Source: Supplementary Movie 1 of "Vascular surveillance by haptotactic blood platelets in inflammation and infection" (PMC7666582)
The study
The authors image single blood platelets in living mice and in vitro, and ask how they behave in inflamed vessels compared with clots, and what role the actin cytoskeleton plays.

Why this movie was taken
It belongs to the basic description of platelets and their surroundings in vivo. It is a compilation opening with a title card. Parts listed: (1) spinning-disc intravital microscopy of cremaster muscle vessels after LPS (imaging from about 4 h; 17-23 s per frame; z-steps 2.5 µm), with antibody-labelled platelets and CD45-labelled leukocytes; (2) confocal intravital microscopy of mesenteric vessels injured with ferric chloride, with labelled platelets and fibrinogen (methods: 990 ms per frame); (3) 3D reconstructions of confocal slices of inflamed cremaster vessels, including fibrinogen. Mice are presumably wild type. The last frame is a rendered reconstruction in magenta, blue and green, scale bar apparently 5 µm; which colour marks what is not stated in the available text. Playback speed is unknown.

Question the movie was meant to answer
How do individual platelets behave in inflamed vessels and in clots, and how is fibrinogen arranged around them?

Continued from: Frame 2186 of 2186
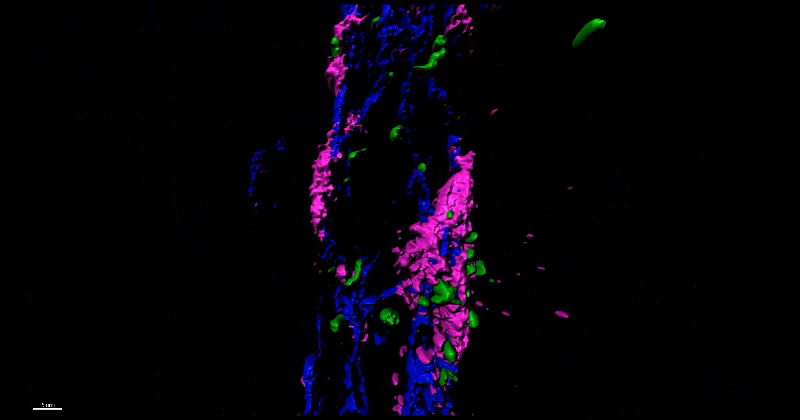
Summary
Platelets on LPS-inflamed cremaster vessels attach singly or in loose groups; the survey view shows them exchanging over about 22 minutes without building a thrombus. One platelet travels about 31 µm in 85 s, slowing from roughly 0.5 to 0.15 µm/s, which fits flow-driven rolling on short-lived bonds. Another keeps its place from 00:00 to 05:06 beside probable fibrinogen while blood streams past, as expected if αIIbβ3 holds it. A third travels about 10 µm with a leukocyte, shifting from its trailing pole to its flank on the way. In the first migration example two platelets converge by 02:16, then the joined track turns back 3-4 µm. In the second, a single platelet advances about 13 µm in 10:29, almost straight, at 1.3 µm/min, and joins a stationary group; crawling by its own actin is the likely cause.

In the ferric chloride thrombus the tail is drawn upstream, some 46 µm of path by 01:15 and little more after. The mass narrows and brightens, probably because myosin IIa pulls through linked integrins, while one lobe is lost. The static venule reconstruction shows dispersed platelets around local fibrin(ogen) deposits.

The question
The movie answers partly. Inflamed vessels hold individual platelets that roll (frame 536), stay arrested or move with leukocytes (891, 1126), or probably crawl (1126, 1726). Bound platelets in the thrombus instead move inward together (1791, 2076). Fibrin(ogen) forms patches along the inflamed wall; platelets gather around the main one but also lie elsewhere (2076-2186). The thrombus views carry only a platelet label, so fibrinogen there cannot be compared. Each behaviour rests on one or two examples, and 17-s gaps weaken cell matching. This movie contains no actin perturbation. In the paper's Supplementary Movie 5, a platelet lacking Arpc2 stays put for more than 11 minutes while a control platelet migrates, yet an Arpc2-deficient thrombus still retracts. That supports Arp2/3-driven crawling and an Arp2/3-independent contraction; myosin's part remains inferred.

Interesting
1. A lone platelet heads almost straight for a stationary group and speeds up near it (1726). It may follow a local cue, such as a gradient of bound fibrinogen or a factor released by the group, or simply a track along the wall. Confidence is low to moderate, since one cell is shown and flow direction is not given. Many tracks scored against flow, clusters and fibrinogen, with and without Arp2/3, would test this.

2. Platelets line the tissue-facing flank of the main fibrin(ogen) deposit, where specks scatter outward (2136, 2186). They may sit at a leak or be crossing the wall. Confidence is low, because of poor depth resolution and masking. Basement-membrane staining, a dextran leak tracer and platelet depletion would help.

3. Some thrombus flank platelets move outward before reversing inward, while the projected area at first hardly changes (1791, 2076). Contraction may start in a stiffer zone and squeeze softer edges, or flow may deform them first. Confidence is low to moderate. Strain maps with flow measurement, comparing control and myosin IIa-deficient platelets, could separate these.

